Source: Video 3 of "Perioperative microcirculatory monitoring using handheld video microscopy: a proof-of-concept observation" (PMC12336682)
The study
The authors use a pen-like incident dark field camera (CytoCam-IDF) to film small vessels under the tongue of one 74-year-old woman having laparoscopic cholecystectomy under general anaesthesia (sevoflurane plus dexmedetomidine infusion). Evaluations were made before induction, 45 and 60 min after the infusion began, and after recovery; five 5-s clips were taken each time.

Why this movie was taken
It appears to be an example of the sublingual recordings; its caption does not say which time point it shows. Single panel, no fluorescent marker. Dark lines on the pale background are blood-filled microvessels; the method shows arterioles, capillaries and venules up to 50 µm wide. Thin blue lines are probably vessel traces drawn by the analysis software, but the paper does not say so. The picture seems to be filmed from a monitor. No scale bar or clock; playback speed relative to real time is not stated.

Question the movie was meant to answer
What can be seen of the sublingual microvessels and their blood flow with this handheld camera in a surgical patient?

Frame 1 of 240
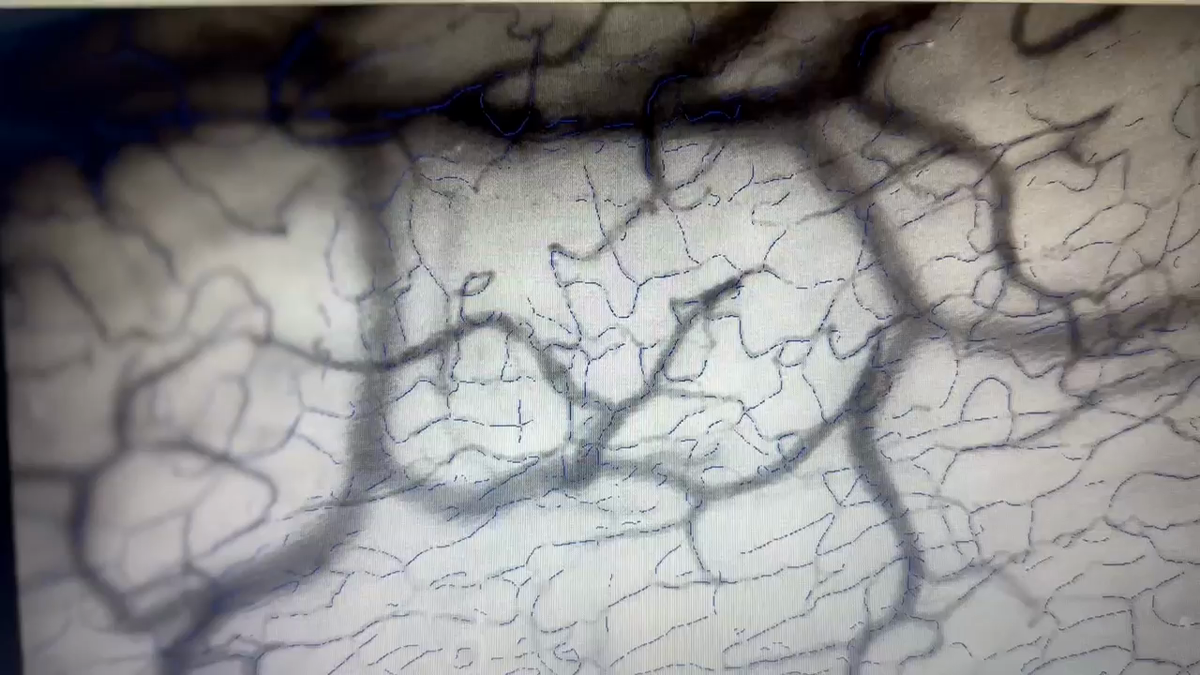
The mucosa under the tongue is fed by arterioles, which constrict or relax to set flow into capillaries. There red cells pass close to the epithelium and connective tissue and give up oxygen before collecting into venules. Haemoglobin absorbs the illuminating light, so what we see is the column of red cells; the vessel wall and cell-free plasma stay largely invisible. The recordings ask whether enough capillaries stay filled and flowing under anaesthesia, when sevoflurane tends to dilate vessels and dexmedetomidine can constrict or relax them depending on dose and site. This clip's time point is not given.

At this moment the bed is well filled with blood. Broad trunks, probably venules from their width and the way smaller branches join them, form a connected mesh, and some look blurred, probably because they lie deeper. Between them, fine capillary-sized vessels loop and interconnect, leaving pale islands of tissue supplied from their edges. I see no obvious large region without vessels. The broken look of many fine vessels could reflect gaps between red cells, but the overlaid traces, probably drawn by software, make that unsafe to read. A still frame shows filling, not flow, so arterioles and venules cannot yet be separated by flow direction.

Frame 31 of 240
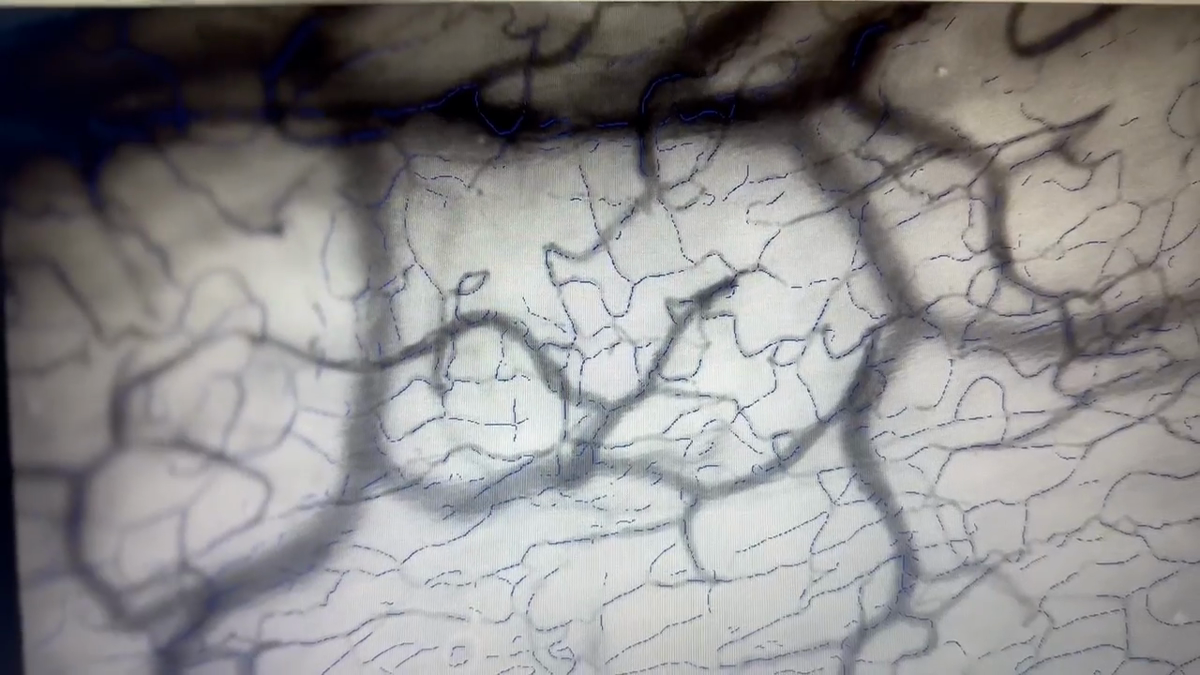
The sublingual bed stays filled over this interval, and blood is moving through part of it. In the arched vessel, the uneven texture of the red-cell column drifts down toward the confluence at roughly a tenth to a fifth of the vessel's width per frame, and the column at its crown darkens slightly. Along the upper edge of the larger polygon in the mesh, a short pale stretch travels toward the mesh's outer vessel between about frames 12 and 28, probably a stretch of blood with fewer red cells. These two vessels are therefore flowing, not merely packed with stalled cells.

The trunks and capillary loops keep their width and filling, so the arterioles upstream are probably not changing tone enough to alter red-cell content here, though slow responses to the anaesthetics could be missed. Inside the broadest trunks no cells can be followed. Where wide vessels meet beside the central pale territory, the blood column looks faintly streaked lengthwise. In venules elsewhere, streams from merging branches can run side by side before mixing, which may be the cause, but the filmed monitor could also produce this texture.

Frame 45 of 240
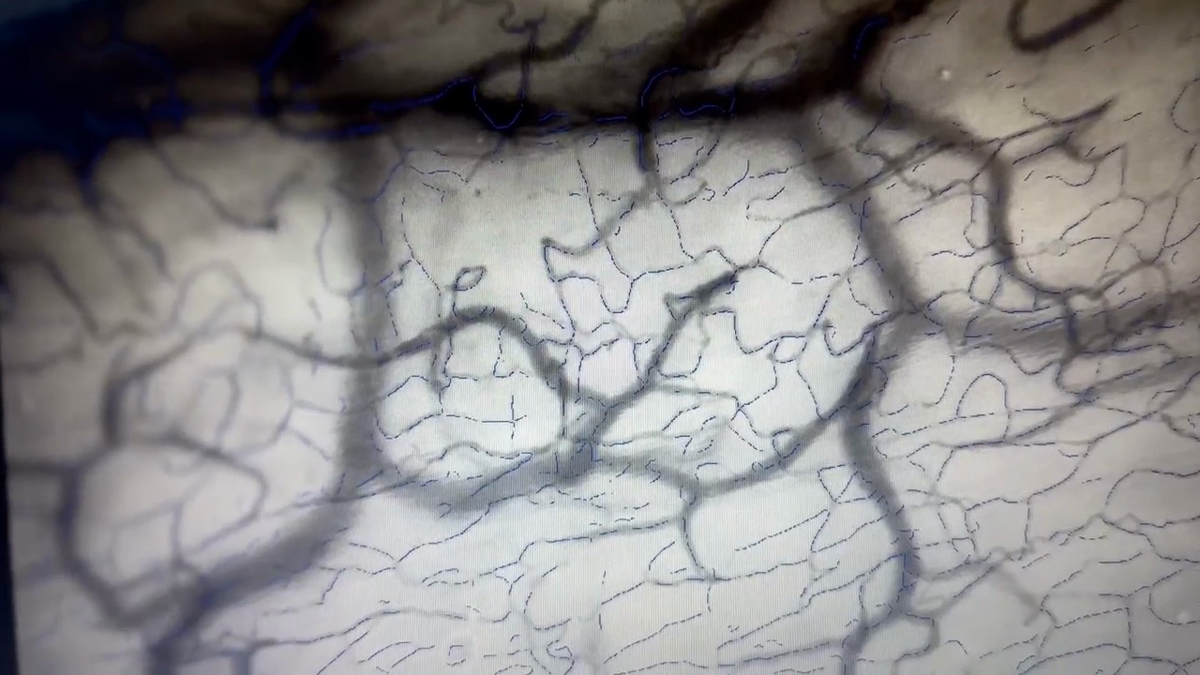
The sublingual bed keeps its filling over this interval, and red cells continue down the arched vessel toward the confluence, now somewhat faster than before. The crown of the arch goes on darkening slightly, so a column richer in red cells is probably arriving there. The slight overall shift carries most of the bed together, so it comes mainly from the filming rather than vasomotion.

Continued flow bears on probe pressure. Venules run at low pressure, and with this type of camera pressure shows mainly as slowed red cells in the larger venules (PMC4512989). Here blood still runs along the arch, and the broad trunks stay wide and dark, including the one bordering the polygonal mesh of blurred vessels. Pressure is therefore not stopping flow in the arch, though a partial slowing cannot be excluded and flow inside the broad trunks is not resolved. The closed loops in the mesh would give blood alternative routes if one segment slowed, but no rerouting is visible.

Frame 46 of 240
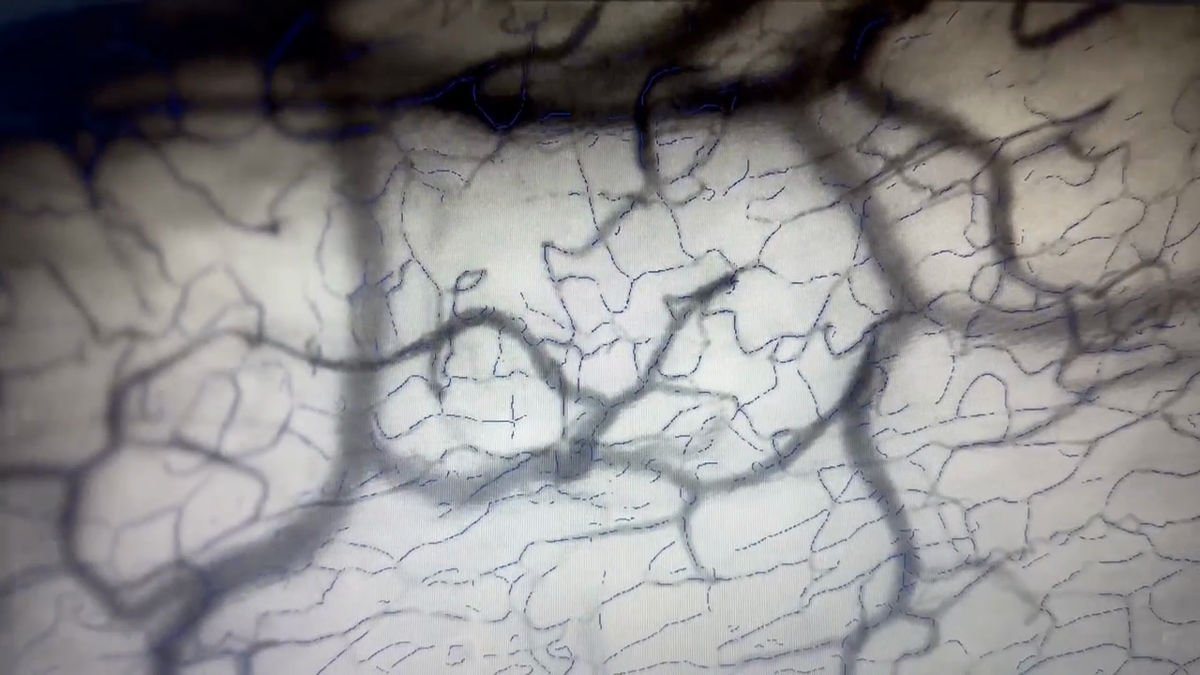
The sublingual bed does not change its perfusion in this single-frame step. In the polygonal mesh, the fine cross-vessels and a small curved branch below the middle trunk look clearer, but all their edges sharpen at once, the whole picture jumps slightly and the branching pattern stays the same. Newly arriving red cells would be expected to fill a capillary progressively from its inlet, so this is probably refocusing or image refresh, not recruitment of capillaries.

The clearer view shows fine vessels subdividing the tissue inside the mesh, which would shorten the distance oxygen must diffuse if they are flowing. The mesh's blur was therefore at least partly from the recording and cannot be taken as evidence of depth. The broad probable venule beside it stays diffuse where a sharper, thinner vessel crosses it, so a deeper position remains plausible for that trunk. One frame is too short to judge whether the flow seen in the arch has changed.

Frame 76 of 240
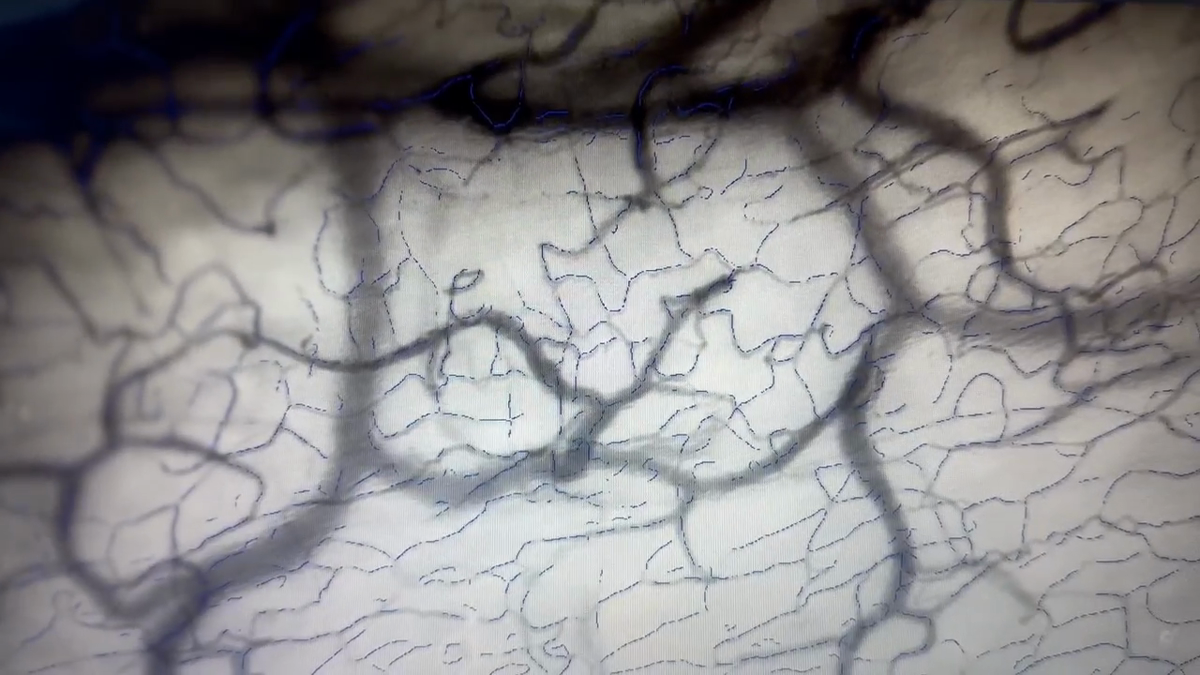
Blood in the arched vessel passes from a dark, cell-rich column to a paler one. By about frame 68 the crown is at its darkest. From about frame 70 a paler stretch appears there, just beyond where the hanging branch and the small closed loop join, while the descending limb is still dark at frame 76. The paler blood probably enters from one of those side branches carrying fewer red cells. The patchy lower limb is therefore a moving boundary in the blood, not a new connection.

Flow direction also begins to identify vessels. The arch carries blood into a wider trunk, as a collecting venule would. In the curved vessel beyond the diffuse descending trunk, a pale stretch climbs toward the dark trunk along the edge of the field, and another pale stretch leaves the larger polygon for the outer mesh vessel at about frames 46 to 58.

The mesh continues to sharpen over the first 15 frames or so, with its dashed traces appearing alongside. That is image detail, not capillary filling. The trunks keep their calibre.

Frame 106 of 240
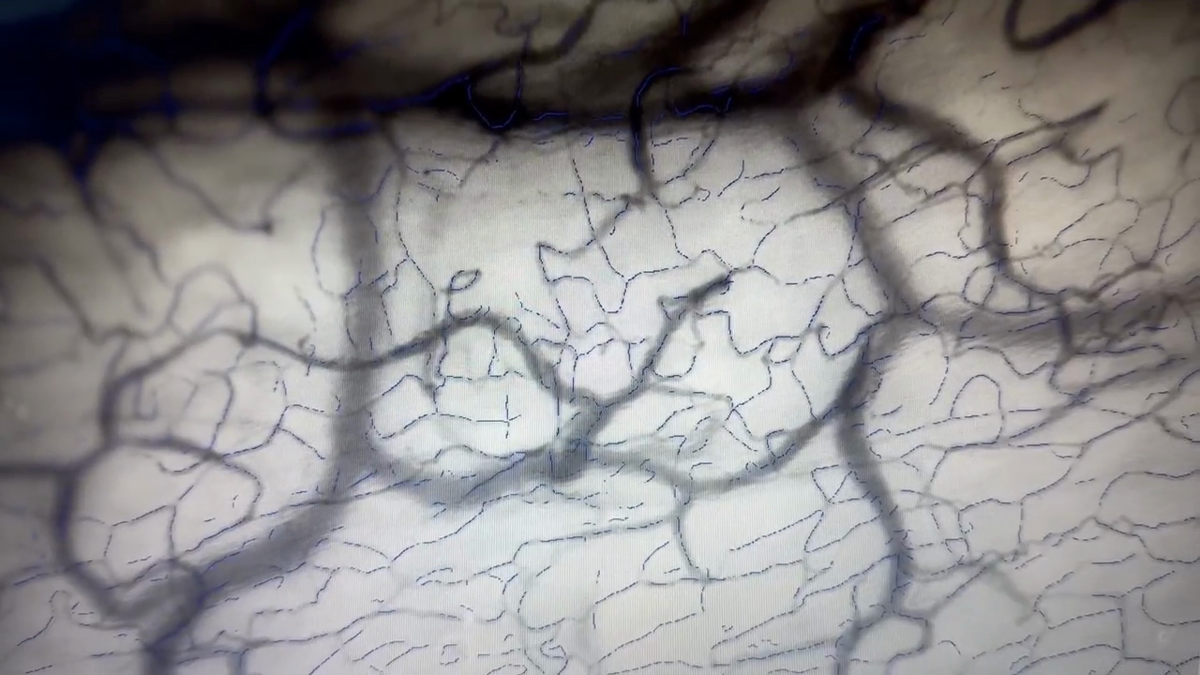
The pale column travels down the arched vessel to the confluence. The crown is palest at about frame 93 and already darkening again by frame 106, when the descending limb near the confluence has become paler. The whole sequence moves at about a third of the vessel's width per frame, so the paler limb is a downstream passage of blood with fewer red cells, not a focus change or a narrowing. The oblique branch also carries its blood toward the confluence. Two vessels joining and draining into one wider trunk mark this as a venular confluence.

At the far end of the arch, beyond the diffuse trunk, red cells part in two directions. One stream crosses the trunk into the arch; the other runs back toward the outer vessel of the polygonal mesh. The vessel joining at that branch point probably feeds both.

Many breaks in the finest vessels keep nearly the same positions, including those inside the arch. Plasma gaps carried by flow should shift, so these breaks are probably part of the overlaid traces and say nothing about whether the capillaries are flowing. The broad trunks hold their width, with no visible sign of arteriolar constriction.

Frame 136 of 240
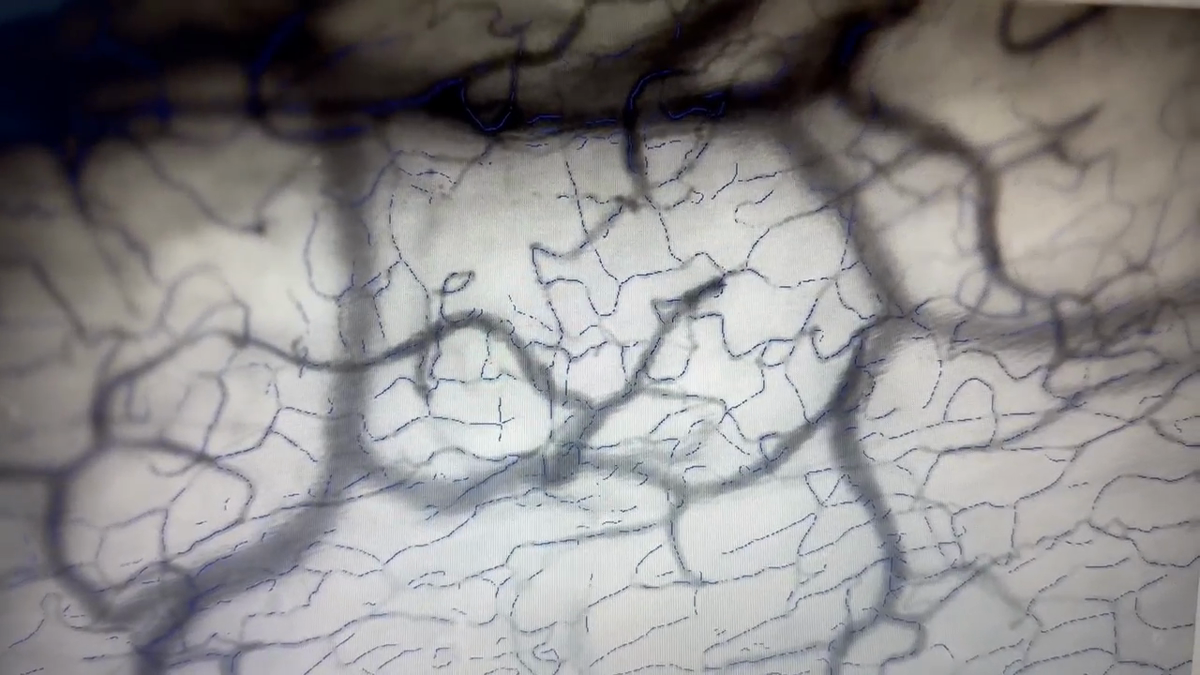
Blood in the arched vessel keeps moving toward the confluence but slows, from about a fifth of a vessel width per frame to about a tenth by the end, while its crown gradually darkens as cell-richer blood returns. In the mesh, a short pale stretch again leaves the larger polygon for the outer vessel at about frames 115 to 130, so that small vessel is still flowing.

Between the diffuse descending trunk and the curved vessel, the territory seems to lose its finest branches. From about frame 120 the dashed lines over its loops and cross-vessels fade almost together. Many vessels remain as paler, softer, more continuous lines, so they still contain haemoglobin, and the curved vessel stays dark. True derecruitment, with an upstream arteriole narrowing and plasma replacing red cells, could also pale a capillary group. It would not readily explain why the markings also fade along the wider crossing vessel, which looks blurred but still filled. Loss of the overlaid trace plus local softening of the image is more likely. The faintest cross-capillary is nearly lost, so a local fall in its red-cell content cannot be excluded.

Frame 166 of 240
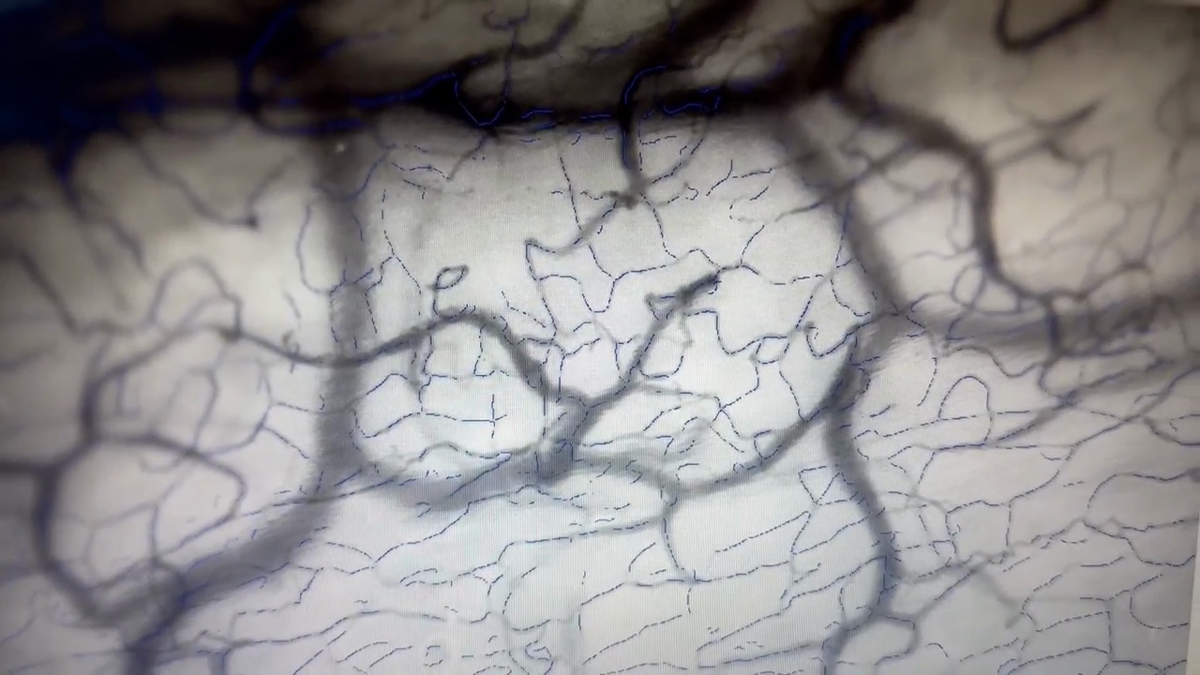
A second dark column passes down the arched vessel. The crown is darkest at about frame 153 and begins to pale by about frame 160, while the descending limb near the confluence is now dark. Blood that was creeping at the start of the interval runs two to three times faster by its end. The earlier paleness of the limb was thus one phase of a repeating alternation between cell-rich and cell-poor blood, about 84 frames from one dark phase to the next. The curved vessel beyond the diffuse trunk also speeds up, still toward the dark edge trunk. A rhythm shared by separate vessels probably reflects pressure changes reaching the whole bed, such as heartbeat or ventilation, though shared vasomotion is possible. Unknown playback speed prevents a choice.

The small loop above the arch stays filled. In oral mucosa elsewhere, capillary hairpins rise into connective-tissue papillae and bring red cells close to the avascular epithelium. This loop could be one seen at an angle, though its inlet and outlet cannot be told apart.

The vessels between the diffuse trunk and the curved vessel remain soft. The trunks keep their width, with no clear sign of capillary loss.

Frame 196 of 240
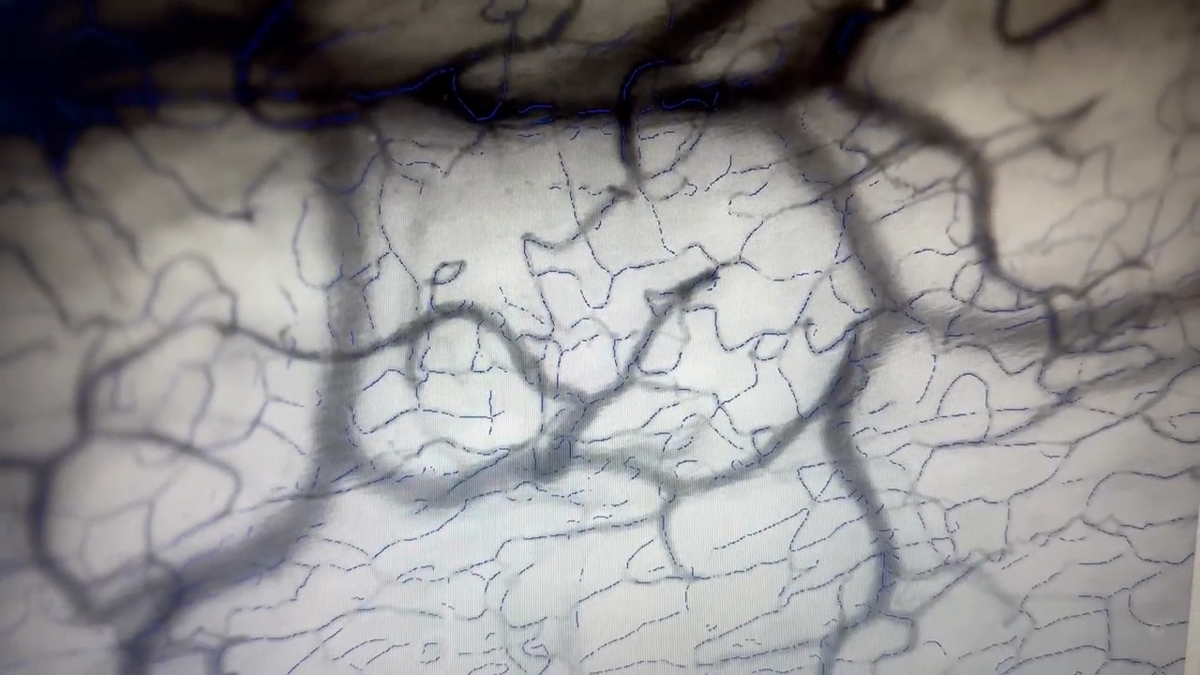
A second pale column travels down the arched vessel, from the crown at about frame 173 to the limb near the confluence at about frame 193. The patchy limb is therefore explained by blood of lower red-cell content moving through it in one consistent direction. The flow then slows again to about a tenth of the vessel's width per frame. The oblique branch carries a similar paler stretch toward the same confluence, palest near its lower end at about frame 185. The repeat supports venular drainage from both branches, fed by streams whose red-cell content rises and falls in step with flow.

The vessels between the diffuse trunk and the curved vessel gradually regain their edges from about frame 166, the wider crossing vessel with them. Such a slow, simultaneous return without a filling front is probably recovery of image detail and not capillary recruitment.

The trunks stay filled at the same width, the small loop above the arch keeps its red cells, and no capillary group empties, so arteriolar tone is probably not shifting enough to alter filling.

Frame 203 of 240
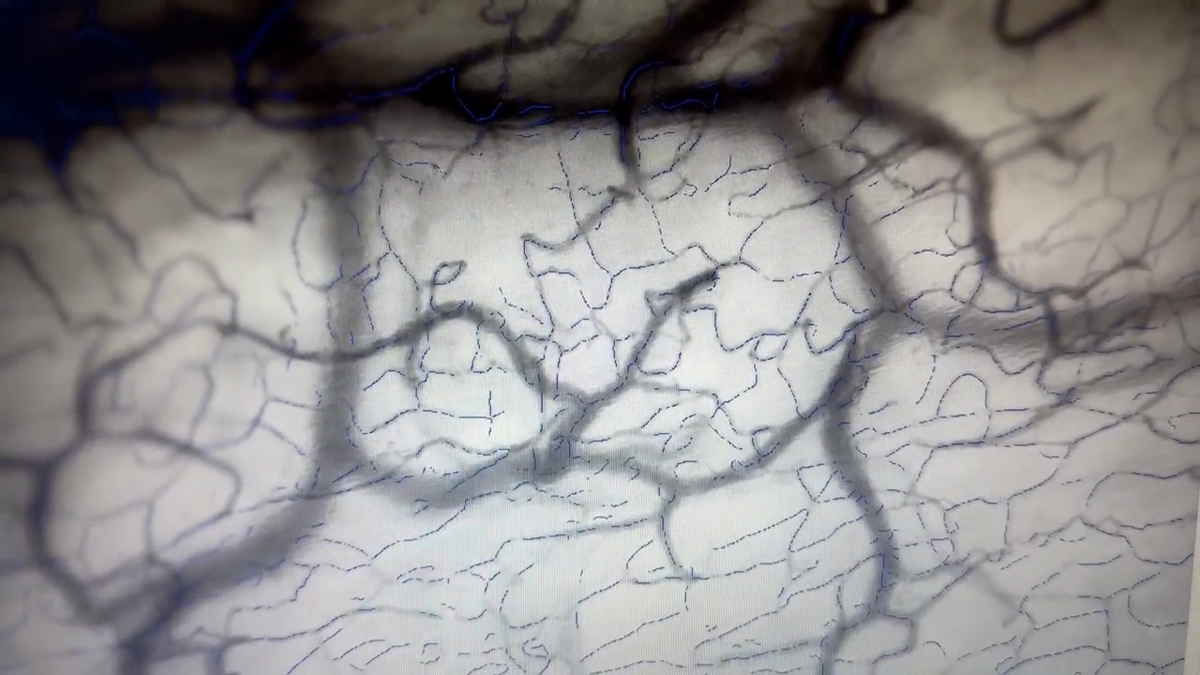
The sublingual bed shows no visible change in perfusion over these few frames. Around the three-way junction of broad trunks at the edge of the central territory, each trunk keeps its width and haemoglobin density, and the small capillary loops on either side stay filled. No wave of darkening or paling passes through the junction, so neither vasomotion nor a shift of blood between its limbs is evident, though so short an interval would miss slow vasomotion and much of the alternation seen in the arch.

The junction shows faint streaks that barely change. They cross the trunk running away from the central territory at a shallow angle and continue past its edge, so side-by-side streams of blood are not a good explanation. Fine tissue fibres or small vessels at another depth, or a texture of the filmed picture, are more likely. The streaks cannot tell us which limb drains the others, and flow inside these broad trunks remains unresolved, unlike in the arch.

